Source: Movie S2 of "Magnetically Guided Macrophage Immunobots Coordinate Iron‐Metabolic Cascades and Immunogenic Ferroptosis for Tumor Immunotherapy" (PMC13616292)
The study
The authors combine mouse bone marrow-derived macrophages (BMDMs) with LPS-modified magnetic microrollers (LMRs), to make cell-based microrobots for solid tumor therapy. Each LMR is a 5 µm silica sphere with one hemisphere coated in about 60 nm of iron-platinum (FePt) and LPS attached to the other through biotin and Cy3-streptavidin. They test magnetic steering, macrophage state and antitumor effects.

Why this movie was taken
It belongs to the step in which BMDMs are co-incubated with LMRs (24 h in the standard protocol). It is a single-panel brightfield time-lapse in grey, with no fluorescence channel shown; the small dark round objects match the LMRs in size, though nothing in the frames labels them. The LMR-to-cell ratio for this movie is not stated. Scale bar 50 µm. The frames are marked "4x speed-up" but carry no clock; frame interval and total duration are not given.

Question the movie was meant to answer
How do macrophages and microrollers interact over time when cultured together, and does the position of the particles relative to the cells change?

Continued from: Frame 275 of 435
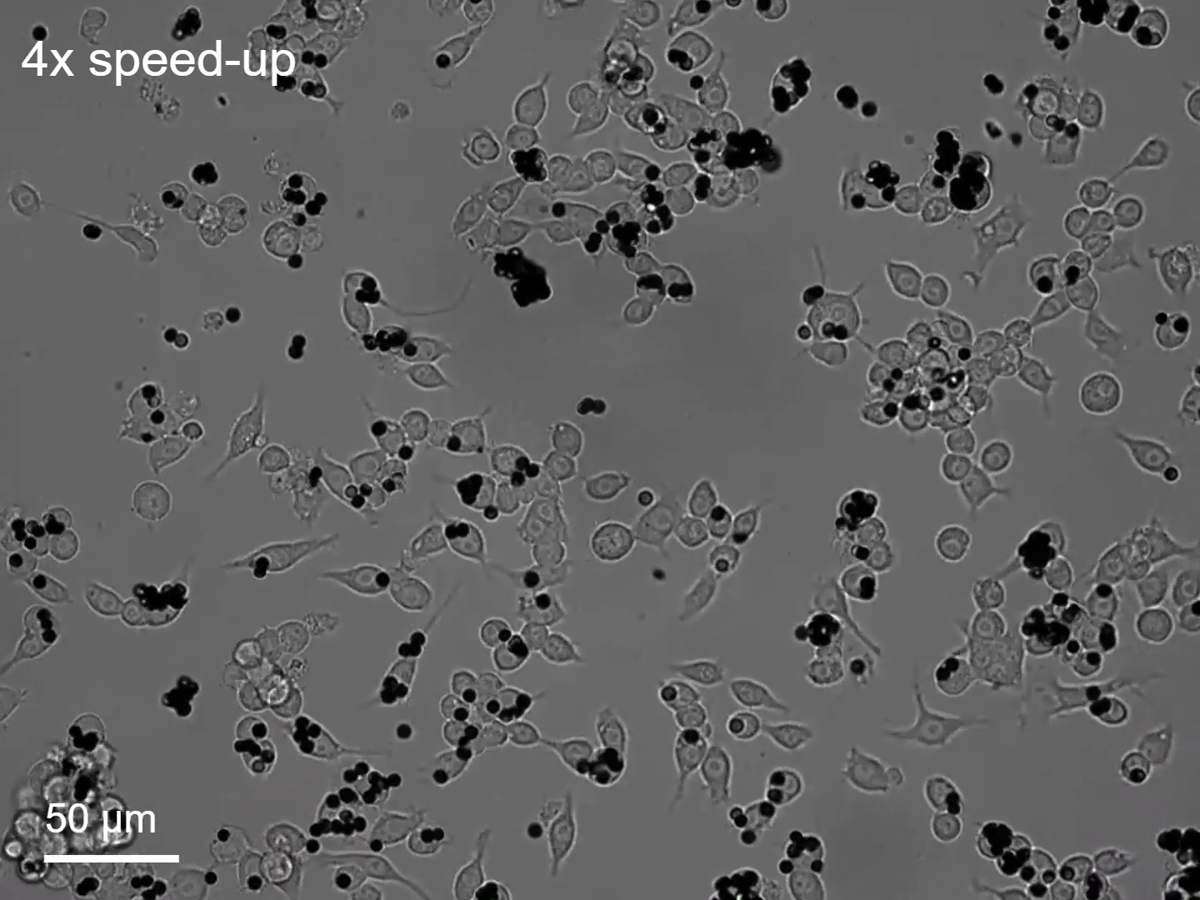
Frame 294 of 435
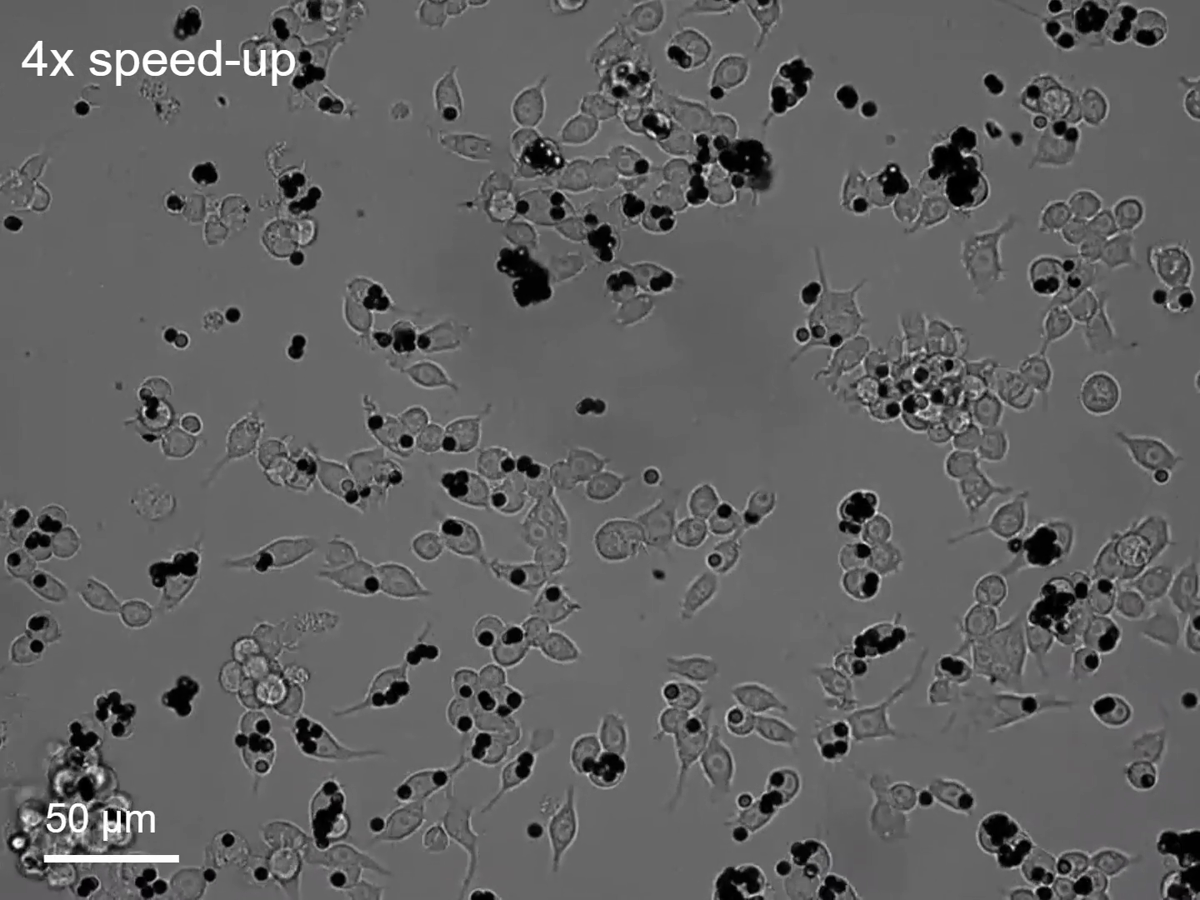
Macrophages divide up shared cargo and carry the portions away. Near the bottom, the loosened load splits: one group is packed inside an elongated cell, while a compact ring of spheres travels about 65 µm to the edge of the lower-left cell mass. The spheres were evidently held by more than one cell or end of a cell, so regrouping can change each macrophage's magnetic load.

Just above, the repolarising cell stretches between its two particle groups, reaches a lone free sphere, which it probably picks up, then contracts and draws the groups closer. Its thin process therefore acts as a tether: the outlying particles are still attached, not lost.

At left, a smooth, round, particle-free macrophage loses its sharp outline within a few frames and becomes a faint, grainy patch. No daughters are visible yet, so lysis and a blebbing, low-contrast stage of division both remain possible; visible cargo was absent, so particle load is an unlikely cause.

The free central trio stays put, and the large aggregate nearby has a spread cell against it but has not moved.

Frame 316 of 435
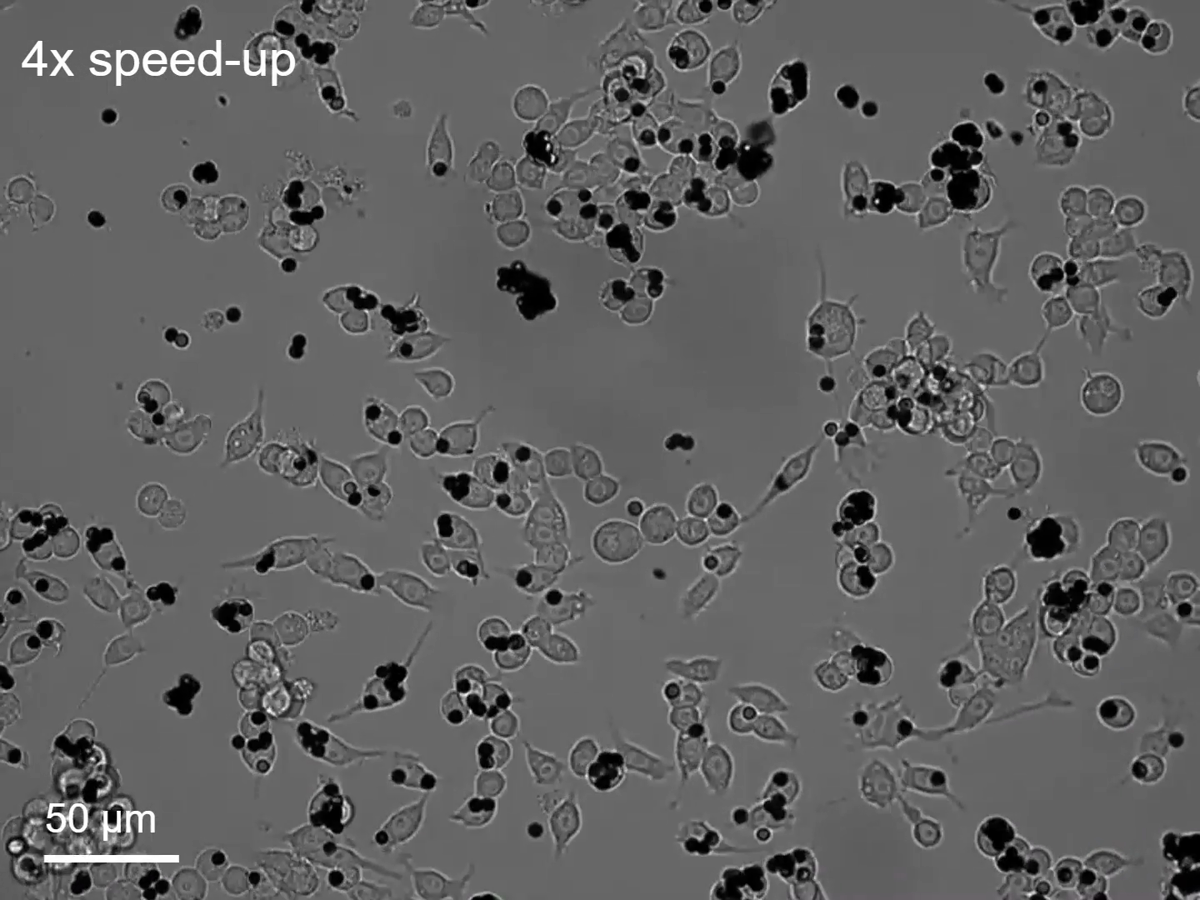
Macrophages are again hauling compact loads over long distances. The ring of spheres that had reached the lower-left cell mass first moves up to a loaded neighbour and packs together, then turns and travels to the neighbouring bright cluster, almost 60 µm from its start, ending bunched against a rounded cell outline. A free clump close to its route stays put, so this is cell transport, not flow.

The tethering cell left of lower centre gathers its two particle groups into one load, confirming that they stayed attached. At the right-hand cluster, by contrast, cargo is divided between cells: a small macrophage shares a spiky cell's chain of particles, then pulls away past the cluster with three of them, leaving two on the spiky cell and a bare sphere between. Particles that bridge two cells can evidently go to either.

At left, the faint, grainy cell becomes dense and blebbed, then resolves into two round cells. This order fits cytokinesis with surface blebbing, again in a cell without visible cargo.

The central trio jumps another 35 µm within a few frames and without a visible cell, then stops. It is probably only weakly attached to the dish and is still unclaimed.

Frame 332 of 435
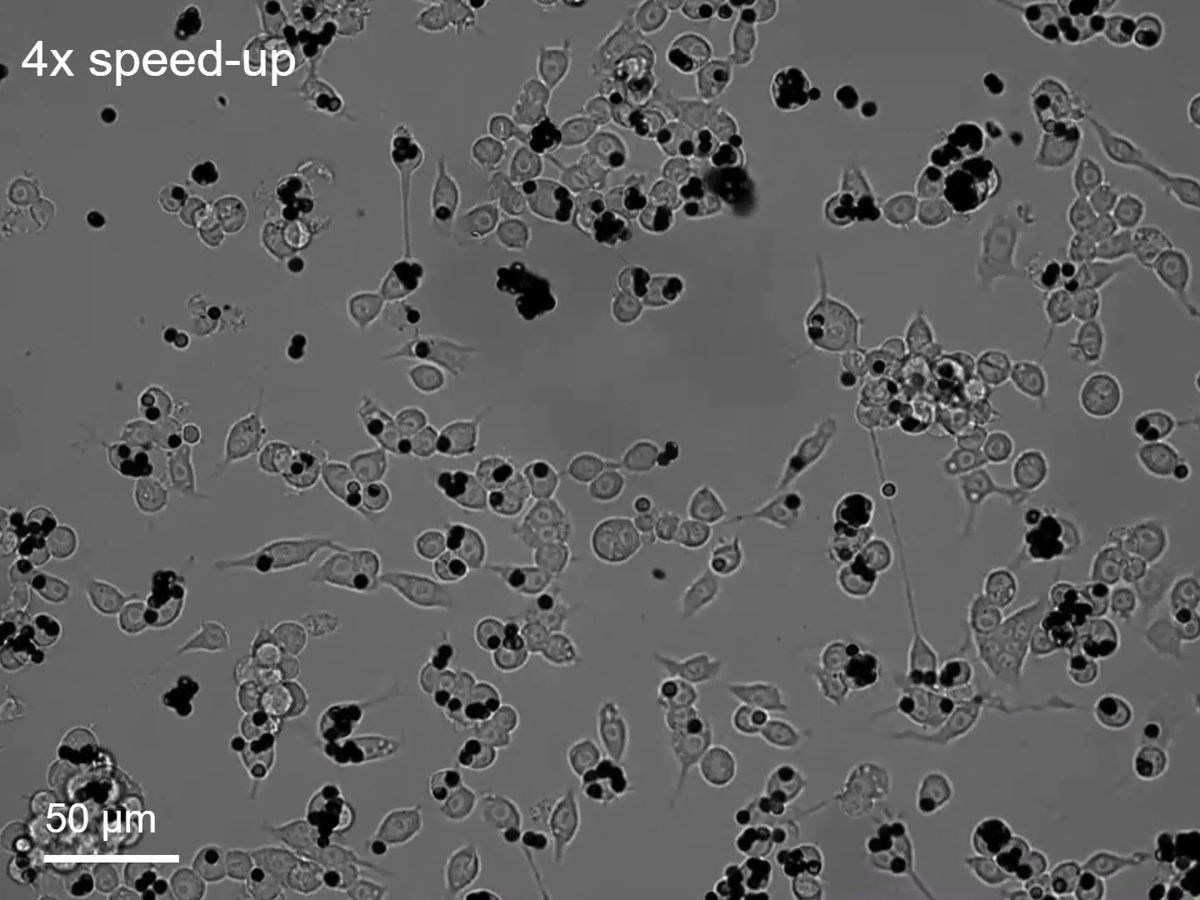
Macrophages are merging, splitting and delivering loads at once. At left, a compact load leaves the bright cluster, crawls up to the new pair of round cells, and goes on to join a mixed group, about 70 µm in all. Below its path, two separately carried loads meet and pack into one.

Cells also separate while staying connected. Left of the upper cluster, a loaded macrophage travels up from a loaded neighbour, leaving a thin strand roughly 40 µm long between their loads. At right, the small cell that took three spheres crawls away from the cluster to a particle-bearing group, trailing a process about 80 µm long. Two spheres go with it; the third, pale-centred, is left beside the process partway, so a carrier can shed cargo as it moves. Slow rear detachment probably draws out these strands, though a membrane bridge between cells could look similar.

In the sparse centre, a particle-free macrophage elongates toward the wandering trio, touches it and draws it slightly inward, so empty cells can still become carriers. Just below, a round, particle-free macrophage gives way to two smaller, touching cells, probably another division. The large aggregate nearby remains unclaimed.

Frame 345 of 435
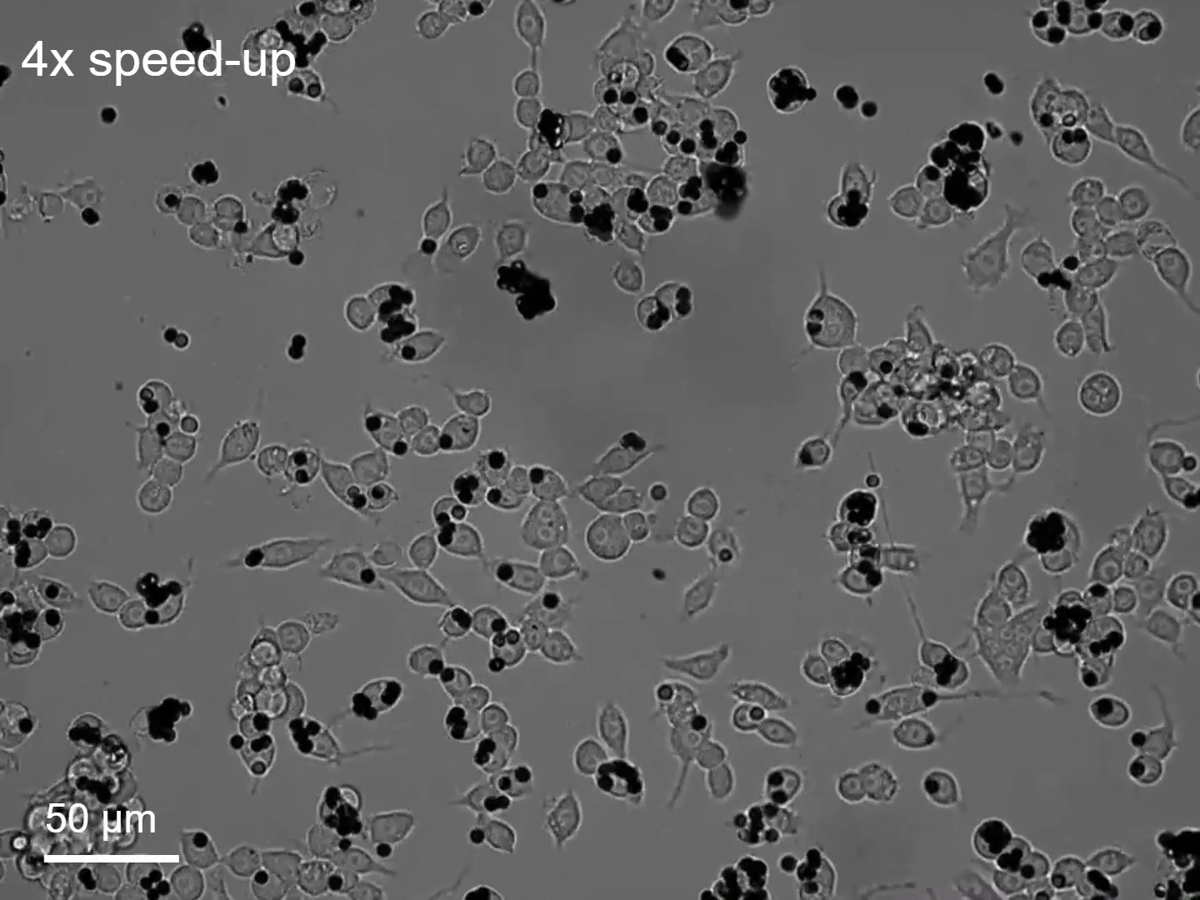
Empty macrophages are becoming carriers even late in the co-culture. Near the lower left, a particle-free cell pulls in its process, rounds up and crawls onto the clump that had sat free beside the bright cluster. It then flattens into a thin sheet and the clump shifts roughly 10 µm, a sign of traction without clear engulfment. In the sparse centre, the cell that touched the wandering trio draws it about 13 µm to its own edge. For part of this time only its thin tip reaches toward the spheres, so the hold is slight and capture is not yet secure.

Loads also rejoin and leave. The macrophage tethered left of the upper cluster abruptly travels back and joins its neighbour's load, as elastic recoil or contraction of the strand would produce; their separation was only temporary. At left, the compact load that had just joined the mixed group leaves within a few frames, heading out of view.

The large central aggregate remains unclaimed.

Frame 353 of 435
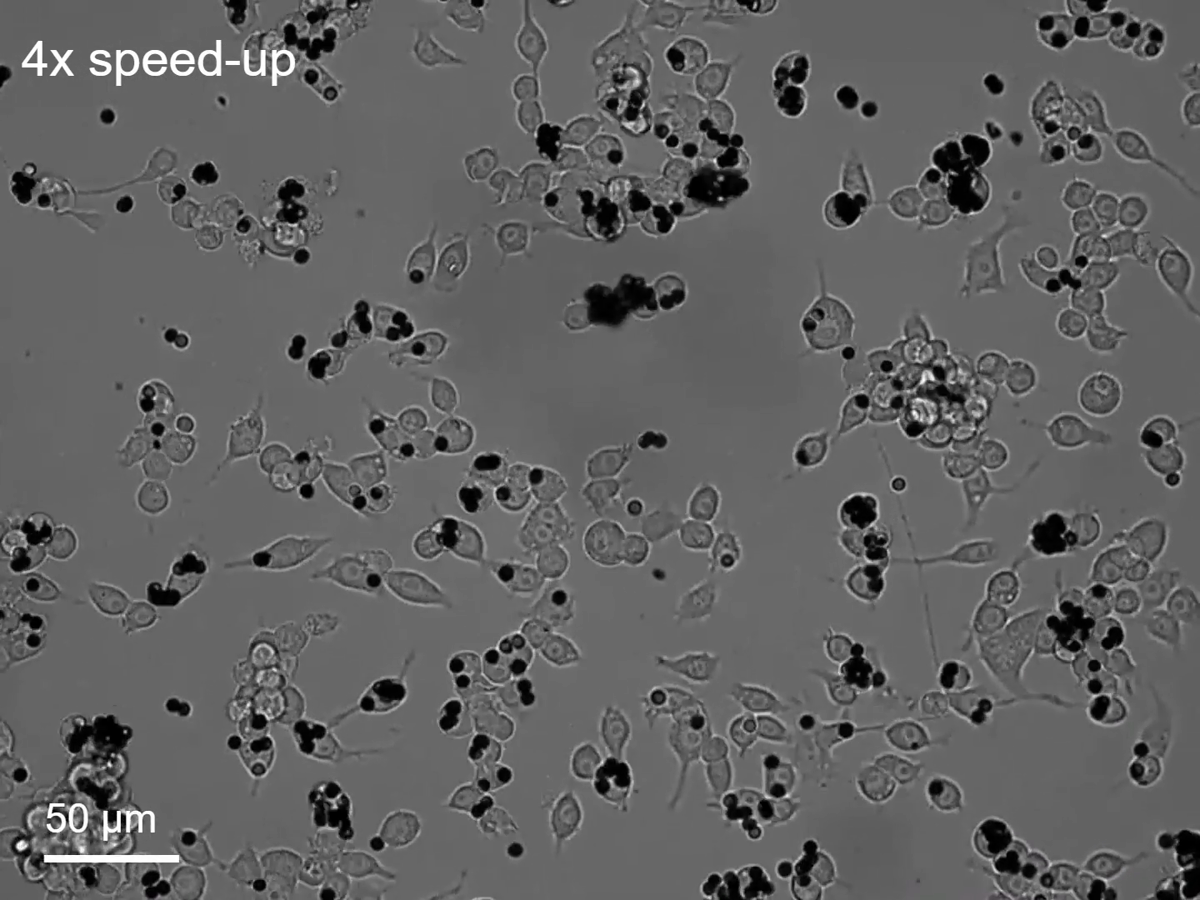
Macrophages finally claim the large central aggregate that had sat untouched for most of the movie. A particle-free cell beside it elongates and sends a process to a neighbouring loaded pair; almost at once the whole clump jumps about 35 µm to that pair, and a small cell, probably the same one, ends on its far side. Several cells linking up and then contracting would explain why a slow approach ends in a sudden shift, as adhesion to the dish gives way. Magnetic attraction between the clump and the pair's particles could help if their caps are magnetised, which the movie cannot show. The clump dwarfs any one cell, so this is shared surface grip, not engulfment.

Likewise, the clump near the lower left is pulled roughly 25 µm onto the bright cell cluster, leaving two spheres behind. To the left of the central aggregate, a compact load is strung into a row that stops just short of a free pair.

The cell beside the wandering trio draws back and leaves it free about 10 µm away, so early contact remains reversible.

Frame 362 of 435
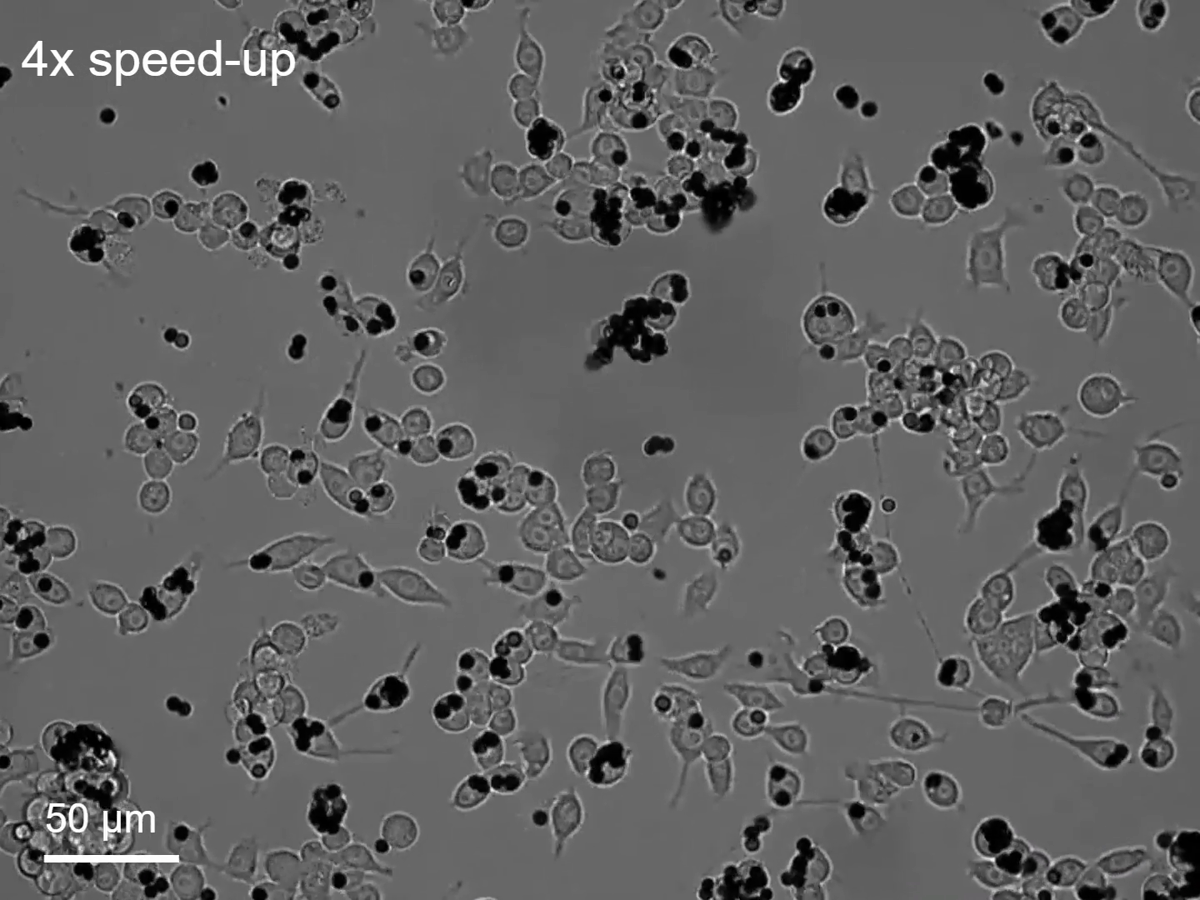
Macrophages are now testing how well the large central aggregate holds together. Its small particle-free cell crawls away, stretching a thin process back to the clump, then retracts that process and rounds up while the clump stays with its loaded neighbour. The cell's grip was therefore weaker than the clump's anchorage. It then disappears from view, probably back under the clump, which opens into distinguishable spheres strung away from the loaded neighbour. Opposing traction would explain this loosening, which fits surface holding.

To the left, one cell pulls out of a shared particle row and crawls about 20 µm with a compact load. Its tether thins until its far end is hard to follow, leaving particles with both sides, so cargo is divided, at least for now, as cells separate.

At upper left, by contrast, a loaded macrophage travels about 30 µm to join its neighbours, keeping its particles bunched. The bright right-hand cluster flattens and its particles become easier to see, probably because its piled cells spread. The wandering trio remains free.

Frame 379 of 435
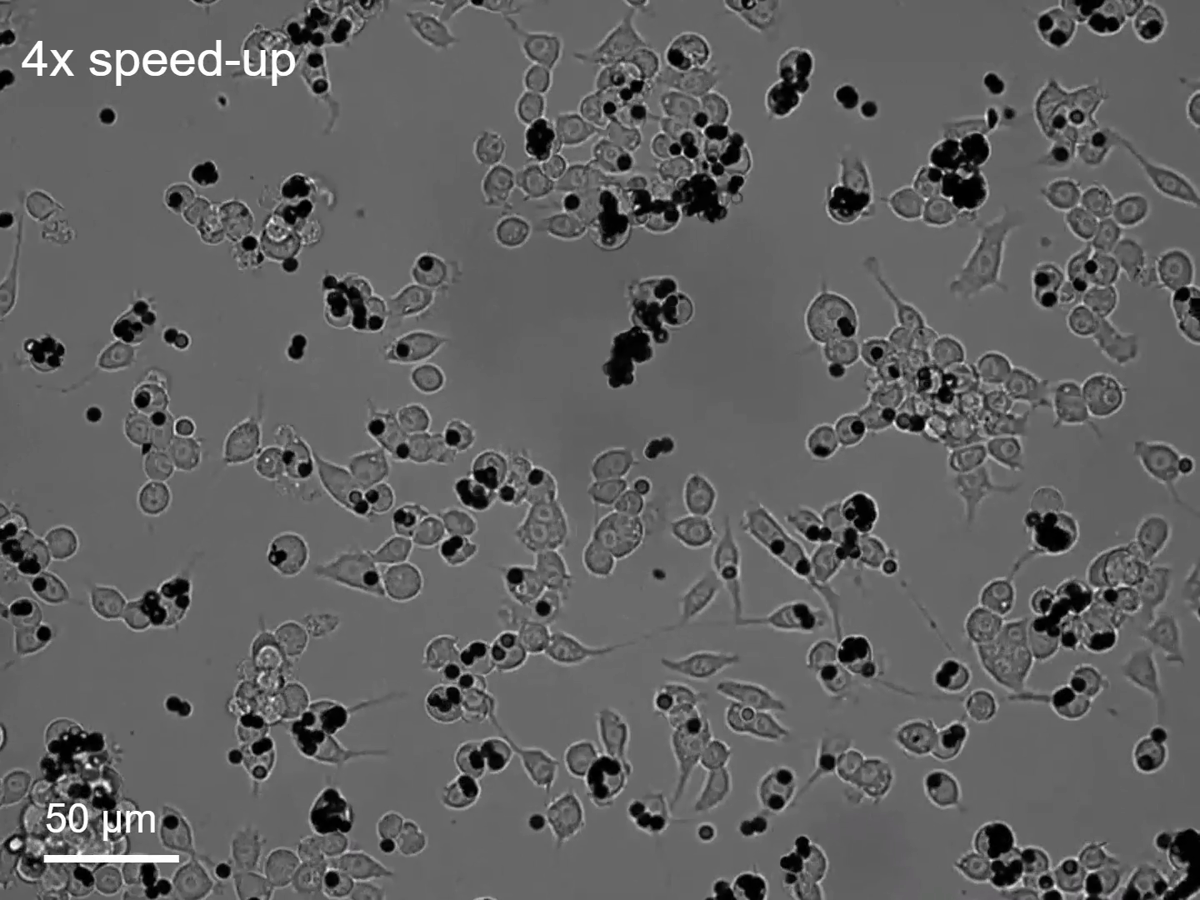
Macrophages are again exchanging cargo on contact, and this meeting ends quickly. At left, one compact load leaves the end of the upper-left cell chain and travels roughly 40 µm down, while a loaded cell comes in from the edge of view. Their particles merge into one clump, then separate into two groups about 35 µm apart, with a lone sphere left behind. Competing adhesion and traction probably pull the clump apart, so some particles were probably held at the surface; which ones changed owner cannot be read.

To the right of these, the elongated carrier that had pulled away from the shared row shortens its tether and returns about 40 µm to it, where the combined particles become tightly packed. A stretched process can therefore bring separated cargo back together.

Left of lower centre, an elongated macrophage abruptly rounds up with its particle inside its outline. This may be mitotic entry with cargo, a chance to see how a load is inherited, but it has not divided.

The large central aggregate swings into a more compact column, still attached to its loaded neighbour; the trio stays free.

